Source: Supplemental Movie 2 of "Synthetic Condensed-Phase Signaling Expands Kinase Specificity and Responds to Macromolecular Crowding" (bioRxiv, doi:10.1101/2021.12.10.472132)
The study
The authors build synthetic condensates in budding yeast (Saccharomyces cerevisiae), recruit kinases and substrates into them, and ask what affects phosphorylation there, including how crowded the cytoplasm is with macromolecules.

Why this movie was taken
To probe the physical state of the cytoplasm in the conditions used. Cells express 40nm-GEMs, self-assembling 40 nm particles fused to a fluorescent protein (mSapphire; shown green), used as tracers whose motion is tracked. Top row: hog1Δ cells (hog1d), lacking the main osmotic stress kinase so that they do not adapt to osmotic pressure. Left to right: DMSO (solvent control), RAPA (1 µM rapamycin, an mTORC1 inhibitor, 2 h), DMSO SORB (DMSO, with 1 M sorbitol for the last hour, osmotic compression), RAPA SORB (rapamycin, with sorbitol for the last hour). Bottom row: hog1Δ; sfp1Δ cells, also lacking a transcription factor for ribosome production: DMSO, then DMSO SORB. HILO illumination, single focal plane, 10 ms per frame, 4 s; clock in ms. Scale bar 5 µm.

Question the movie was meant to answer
How do the GEM particles move in each condition, and does their motion differ between treatments and genotypes?

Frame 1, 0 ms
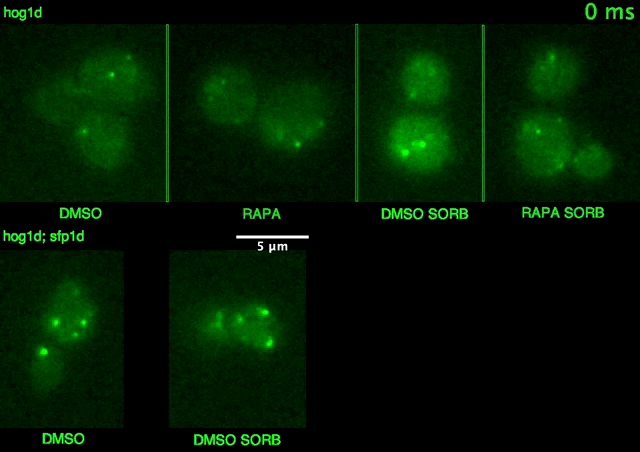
These budding yeast carry 40nm-GEMs, inert self-assembling particles that wander by thermal motion through the cytoplasm. Ribosomes, somewhat smaller than the GEMs, are major crowders at this scale, so GEM mobility reports how freely large complexes can move. In other work, mTORC1 inhibition lowered ribosome concentration and sped up GEMs. Loss of Sfp1, which promotes ribosome production, should act similarly without the drug. Sorbitol does the reverse: water leaves the cell and the remaining macromolecules are packed closer together. Without Hog1, cells cannot mount the normal glycerol response, so compression should persist through the hour of treatment. Combining the treatments asks whether having fewer ribosomes offsets the water loss.

In every condition, cells hold one to several discrete GEM puncta over a diffuse cytoplasmic haze, probably out-of-focus or fast-moving particles plus autofluorescence. The brightest puncta, in hog1Δ with sorbitol and in both hog1Δ; sfp1Δ samples, may be overlapping particles or clusters. The hog1Δ cells in sorbitol look rounder and somewhat smaller than the DMSO cells, and the double mutants are also small, as expected from water loss and Sfp1 loss respectively, but two or three cells per condition cannot establish this. A single 10 ms exposure gives positions only, so mobility is still unknown.

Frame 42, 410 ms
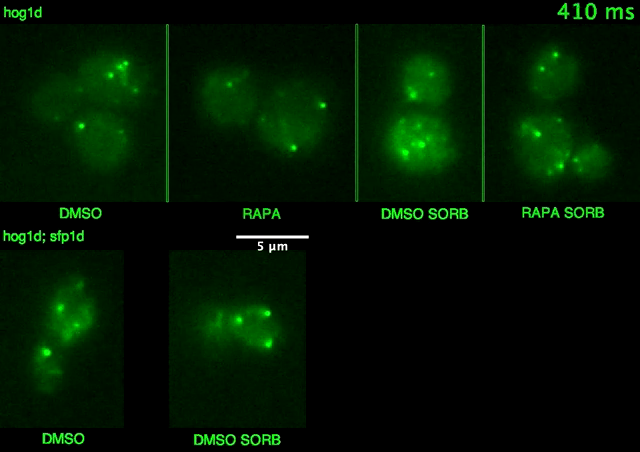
The GEMs are now showing their mobility, and compression separates the conditions at once. In hog1Δ; sfp1Δ with DMSO, puncta in the larger cell rearrange, appearing and fading as particles probably enter and leave the focal plane; one on its flank, if it is the same particle throughout, wanders about 1 µm. With sorbitol, the three brightest GEM puncta stay almost in place, as does the bright pair in hog1Δ with sorbitol, all shifting by less than about 0.2 µm. This fits a compressed cytoplasm that confines 40 nm particles, though clustering or tethering could also hold bright puncta still.

Uncompressed hog1Δ cells are mobile too. With DMSO, a punctum on the upper cell's flank moves about 0.7 µm and the bright one in the lower cell about 0.4 µm. With rapamycin, a punctum travels about 1.3 µm along the larger cell's edge, if it is one particle through a dim spell. Steps of all trackable puncta give roughly 0.3 µm²/s with rapamycin against 0.2 µm²/s with DMSO, an early hint that the drug loosens the cytoplasm. In rapamycin plus sorbitol, most main puncta stay local, but one in the upper cell and one in the mother shift about 0.2-0.3 µm, so any rescue is small. Fast particles blur or leave focus, biasing the eye toward slow ones.

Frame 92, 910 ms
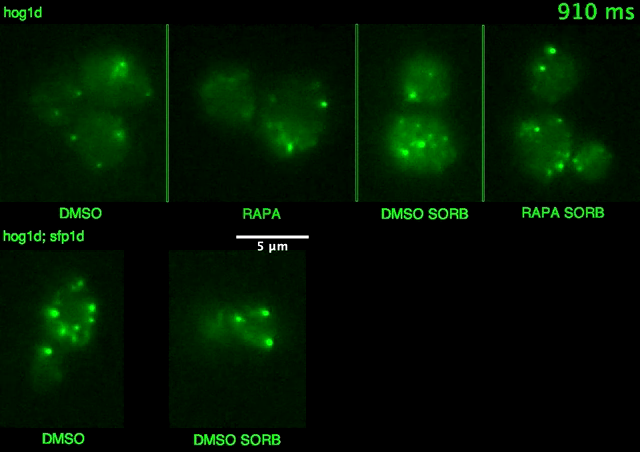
Sorbitol's restraint of the GEMs now shows in hog1Δ as well as in the double mutant. In hog1Δ with DMSO, a punctum in the lower cell drifts stepwise by almost 1 µm, and one on the upper cell's flank does much the same if it is one particle. With sorbitol, the bright puncta of both genotypes stay within about 0.1-0.2 µm, as expected if compressed macromolecules cage them.

In hog1Δ; sfp1Δ with DMSO, puncta keep coming into focus until they ring a dark interior, probably the vacuole or possibly the nucleus, either of which would exclude GEMs and leave them a thin peripheral cytoplasm. The bright punctum in its smaller neighbour barely moves, however, so local confinement or a heavy cluster can mimic crowding.

Rapamycin plus sorbitol gives an intermediate picture: some puncta shift about 0.3 µm while others stay put, so any rescue looks partial. With rapamycin alone, the two bright puncta end near where they began but roam up to about 0.5 µm in between. Across all trackable puncta, steps there are larger than with DMSO, equivalent to about 0.36 against 0.17 µm²/s, as expected if the drug has thinned out ribosomes.

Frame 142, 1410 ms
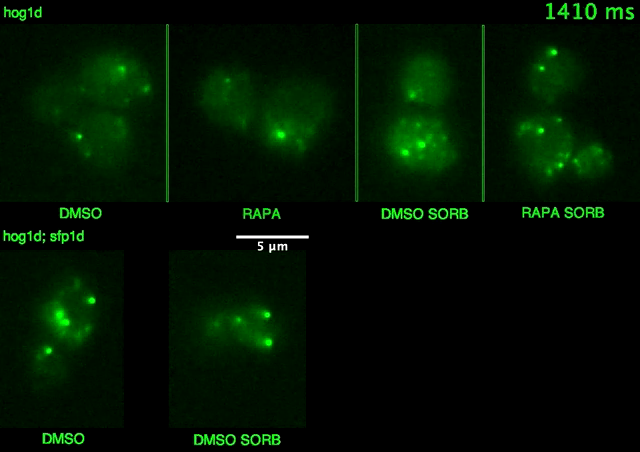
GEMs in rapamycin-treated hog1Δ cells travel well beyond local jiggling. The bright punctum on the larger cell's flank leaves focus within about 250 ms, and the one near its lower edge shifts about 1 µm if it is a single particle, though neighbours overlap it. The DMSO control is mobile too, with a faint punctum in the lower cell wandering about 1 µm while another fades, but its trackable GEMs step less on average, about 0.15 against 0.37 µm²/s with the drug. That difference is lost when only the longest-lasting puncta are watched, because the fastest particles soon leave focus.

With sorbitol, the bright GEMs hold within about 0.1 µm in hog1Δ and about 0.25 µm in the double mutant. Free diffusion would spread them further with time, so this persistence strengthens the case for caging, with tethering still possible. Sfp1 loss does not visibly release them. Without sorbitol, the double mutant's peripheral ring breaks up as puncta fade and two bright ones end close together, while the smaller cell's punctum stays fixed.

In rapamycin plus sorbitol, one mother-cell punctum moves about 0.35 µm and most others barely shift, so any rescue remains weak.

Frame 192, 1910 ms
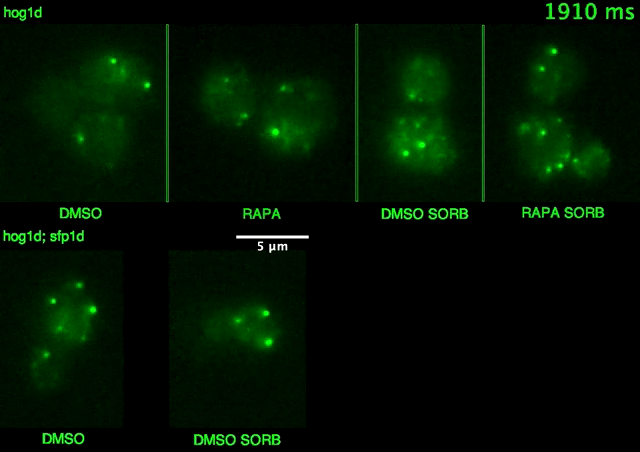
The double mutant's uncompressed cytoplasm is still fluid enough to separate GEMs that had met. In hog1Δ; sfp1Δ with DMSO, the two bright neighbouring puncta disperse into fainter signal, so they were probably a chance encounter rather than a stable cluster. A punctum emerges from that region and ends about 1 µm away if it came from the pair, and the flank particle shifts about 0.7 µm. Even the smaller cell's "fixed" punctum now moves roughly 0.3 µm.

With sorbitol, most bright GEMs in both genotypes remain within about 0.1 µm, so confinement has outlasted this remixing; one of the double mutant's drifts about 0.2 µm. In rapamycin plus sorbitol, one mother-cell punctum shifts about 0.25 µm while the others barely move, leaving little visible rescue.

Rapamycin alone comes closest to its control here: the brightest punctum moves about 0.5 µm and others enter focus in both cells, while with DMSO some puncta come and go and the lower cell's roams about 0.45 µm before ending near its start. Pooled steps still favour the drug, about 0.28 against 0.22 µm²/s, so a handful of bright particles is a poor guide to a modest effect.

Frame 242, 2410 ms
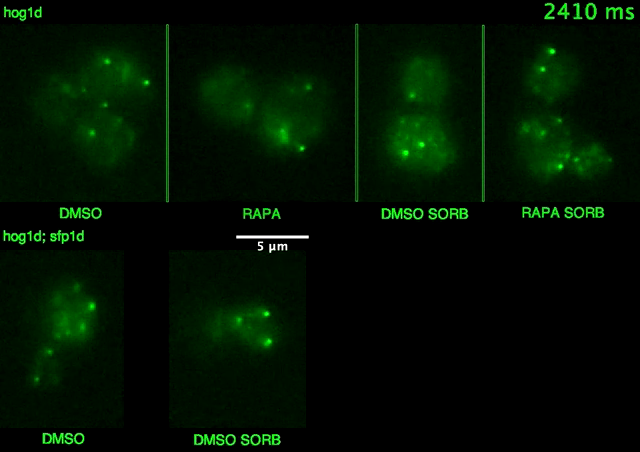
GEMs in the uncompressed cytoplasm keep exchanging through the focal plane, while those under sorbitol stay caged. In rapamycin-treated hog1Δ, the brightest punctum blurs into diffuse signal within about 250 ms as others emerge elsewhere in the same cell, and its region brightens again before the end, so movement through focus is likelier than bleaching. With DMSO, the lower cell's punctum likewise vanishes before one appears nearby. Trackable GEMs step about twice as far in the squared sense with the drug, 0.32 against 0.15 µm²/s. In other work, fission yeast GEMs have a diffusivity of about 0.3 µm²/s (PMC10027447), enough to carry them most of a micron in this interval. The bright compressed puncta end about 0.1 µm or less from their starts in both genotypes, and most with rapamycin plus sorbitol do nearly as little.

A small net shift is not unique to sorbitol, however: flank puncta in uncompressed hog1Δ and hog1Δ; sfp1Δ cells end only about 0.2-0.3 µm away. They roam 0.4-0.5 µm on the way, so these are particles returning, probably hemmed in by the cell cortex, rather than particles held still. The double mutant's peripheral ring reforms, then fades again.

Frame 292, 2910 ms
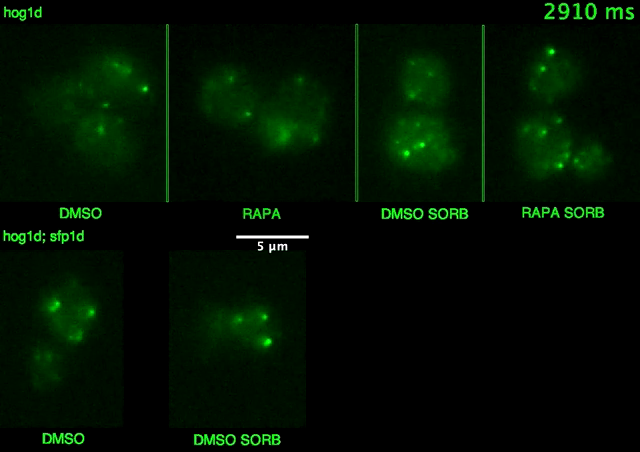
Compression still slows the GEMs, but one now slips slightly. In hog1Δ; sfp1Δ with sorbitol, one of the two brightest puncta dims and shifts nearly 0.3 µm, mostly in the last 200 ms, while its two neighbours hold within about 0.1 µm. Slow escape from a crowded pocket would explain this, but so would one of two overlapping particles leaving or bleaching, since the dimming and the shift coincide; its bright neighbour is briefly double-lobed, so overlap does occur here. In hog1Δ with sorbitol, the bright pair stays put.

The uncompressed double mutant turns over much faster. In its smaller cell, one punctum gives way to haze, while the long-confined one fades but stays faintly visible within about 0.4 µm of its place, so it is still confined and has probably lost focus or fluorescence. In the larger cell, GEMs gather on the opposite flank.

Under rapamycin, a bright edge punctum vanishes within about 100 ms and others appear in both cells. In the DMSO control, flank and lower-cell puncta shift about 0.4-0.7 µm, though one stays still. Pooled steps again favour the drug, about 0.32 against 0.18 µm²/s. With rapamycin plus sorbitol, the bright mother-cell puncta move about 0.1 µm or less; only fainter bud puncta blur, leaving little sign of rescue.

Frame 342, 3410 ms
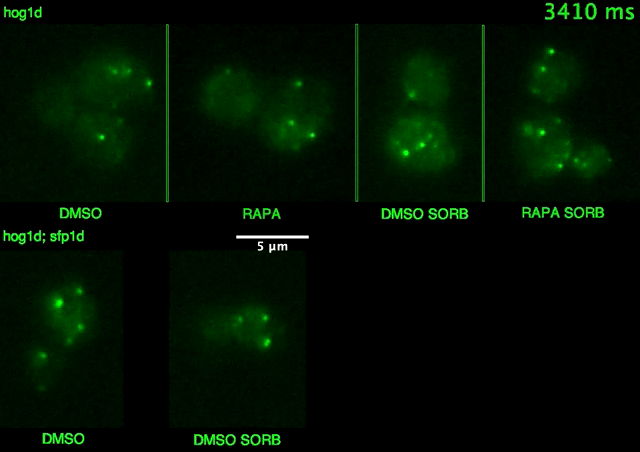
Compressed cytoplasm still keeps most GEMs in place, though the one that slipped keeps creeping. In hog1Δ; sfp1Δ with sorbitol, that punctum falls to about half its earlier brightness and wanders within about 0.3 µm, ending roughly 0.2 µm from where this interval began. The lasting loss of brightness suggests that a particle left it or bleached, and the remaining motion fits slow drift through a crowded cytoplasm better than rigid tethering. The bright pair in hog1Δ with sorbitol holds within about 0.07 µm. With rapamycin plus sorbitol, most bright puncta are equally still, and one in the mother wobbles by about 0.2 µm, so ribosome loss, if it occurred, barely frees them.

Without sorbitol, GEMs keep mixing. In the double mutant's smaller cell, the faded punctum sharpens again near its old place within about 200 ms and a second one appears, so at least part of the earlier fading was movement out of focus. Under rapamycin, one cell's two puncta disappear into haze while its neighbour gains sharp ones. The DMSO control's flank and lower-cell puncta end about 0.5 µm away, yet its trackable GEMs as a whole step less than those with the drug, about 0.17 against 0.37 µm²/s.

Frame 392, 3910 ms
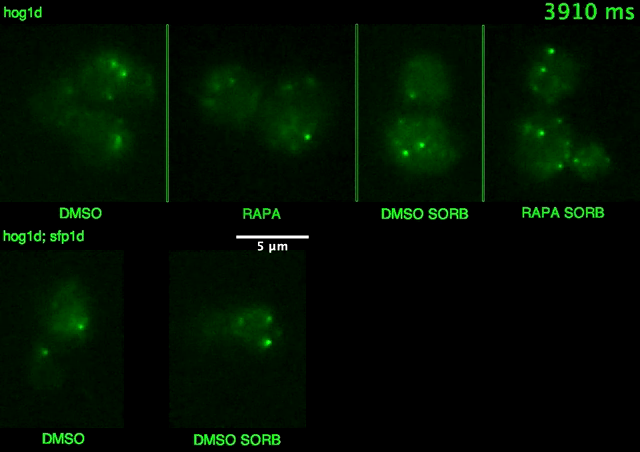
GEMs in uncompressed cytoplasm keep separating and remixing, while compressed ones stay caged. In hog1Δ; sfp1Δ with DMSO, the brightest punctum resolves into at least two within about 80 ms and then disperses, so it was probably overlapping particles rather than one heavy cluster. By the end, one sharp punctum remains on the larger cell's flank. Whole-cell fluorescence here has fallen to about half its early level, so bleaching probably thins the visible particles along with loss of focus.

With DMSO, the hog1Δ lower-cell punctum dims, and an elongated signal appears about 1 µm away, either that particle or new ones close together. Under rapamycin, a flank punctum shifts about 0.35 µm while its neighbours fade. Although that one moves little, trackable GEMs with the drug still step more, about 0.40 against 0.21 µm²/s.

The bright pair in hog1Δ with sorbitol and the main puncta in rapamycin plus sorbitol end about 0.1 µm or less from their starts. The double mutant's slipping punctum shifts about 0.2 µm further and stays dim. Sorbitol's slowing is the largest effect here. Rapamycin's speeding-up is smaller but has recurred in each interval; rescue under compression needs many more cells.

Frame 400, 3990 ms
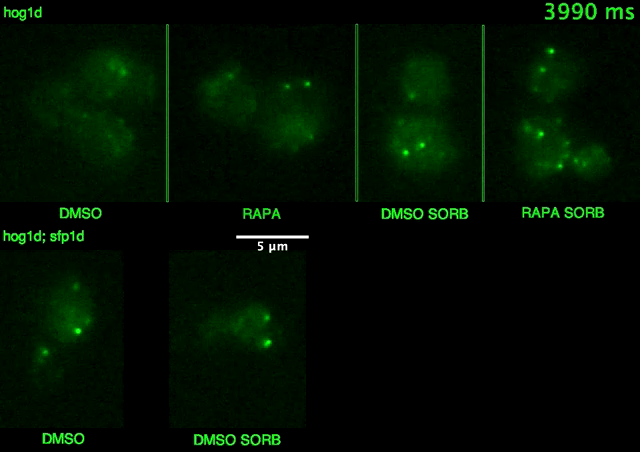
Even over this final 80 ms, GEMs in uncompressed cytoplasm move and change focus visibly, while sorbitol-treated cells hold most of theirs. In hog1Δ; sfp1Δ with DMSO, the flank punctum shifts about 0.35 µm, close to what free diffusion at a few tenths of a µm²/s would give, and another emerges at the cell's far end, so exchange through the focal plane continues alongside bleaching. Its smaller neighbour's punctum stays put.

In hog1Δ with DMSO, the elongated signal disperses within about 30 ms, so it was probably a brief overlap or a particle crossing focus. Under rapamycin, the bright edge punctum fades as two sharpen on the opposite side, which is comparable turnover over so short a time.

Most bright GEMs with sorbitol move by less than about 0.1 µm in both genotypes and with rapamycin; the exception is the double mutant's slipping punctum, which shifts by 0.1-0.15 µm. Compression therefore restrains motion even at this timescale, and any rescue is too small to see here.

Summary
40nm-GEMs are driven by thermal motion, and their steps reflect how macromolecules pack the yeast cytoplasm at the scale of large complexes. Sorbitol draws out water, and without Hog1 the cells should not recover, so the cytoplasm should stay compressed. All treatments preceded imaging; the movie samples a steady state for 4 s, apart from probable bleaching, with whole-cell signal falling by about a third to a half.

Without sorbitol, GEMs wander and exchange through the focal plane in both genotypes. In hog1Δ; sfp1Δ, they ring a dark interior at 910 ms, mostly give way to haze by 2410 ms, regroup by 3410 ms and leave two main puncta in the larger cell at 3990 ms. Puncta also turn over in hog1Δ with DMSO or rapamycin.

With sorbitol, the bright hog1Δ pair stays within about 0.1 µm from 910 to 3990 ms. The double mutant's brightest puncta also persist, though one slips about 0.35 µm after 2410 ms while losing about half its brightness. With rapamycin plus sorbitol, most puncta hold, but by 2410 ms one in the mother has shifted about 0.3 µm and one in the upper cell about 0.4 µm.

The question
Largely answered for these fields. Sorbitol strongly restrains GEMs in both genotypes: most bright puncta remain recognisable in place from 910 to 3990 ms, whereas uncompressed cells rearrange. Median diffusivity of trackable particles falls from 0.17 µm²/s in hog1Δ with DMSO, and 0.30 in hog1Δ; sfp1Δ, to about 0.02-0.04 with sorbitol. A similarly large drop is known in fission yeast with 1 M sorbitol (PMC10027447).

Rapamycin and Sfp1 loss each roughly double GEM mobility without sorbitol: 0.32 µm²/s with the drug and 0.30 in the double mutant, against 0.17. The drug's advantage holds in every half-second of the movie and in both of its cells. It is easily missed by eye, because the longest-lasting puncta travel similar net distances. The direction fits fewer ribosomes, which other work reports after TORC1 inhibition (PMC10312499); the movie does not measure ribosomes. Fast particles lost to blur make these values slight underestimates.

Under sorbitol, neither rapamycin nor Sfp1 loss restores free diffusion. Over 0.5 s, mean squared displacement is two to three times that of hog1Δ with sorbitol, about 0.02 against 0.008 µm², but a few drifting puncta carry it, so relief is weak and uncertain. Each condition shows only one field of two or three cells, so the genotype and drug effects need many more cells.

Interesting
1. Mobility varies within one condition. The uncompressed double mutant's smaller cell keeps a punctum within about 0.5 µm of one place for 4 s, fading and sharpening, while its neighbour's GEMs remix. This could be local crowding, cortical contact or a heavy cluster. In fission yeast, individual GEMs vary about 400-fold (PMC10027447). I am fairly sure of the difference, unsure of its cause. Single-particle brightness and membrane markers would separate these.

2. Compressed GEMs sit in lasting pockets, yet the double mutant's punctum slips and keeps creeping by 0.2-0.3 µm. This suggests cages that occasionally yield, but its dimming means loss of one of two overlapping particles could also shift it; tethering or clustering remains possible for the others. I am fairly sure of the confinement, less of the mechanism. Longer tracks, sorbitol washout and GEMs of other sizes would test it.

3. In rapamycin plus sorbitol, puncta persist on both sides of the bud neck (910-3990 ms), with no clear crossing seen. Compression may slow mother-bud exchange of large complexes, or this may be chance in one cell. My confidence is low. Photobleaching the bud's GEMs with and without sorbitol, with a septin marker, would test it.

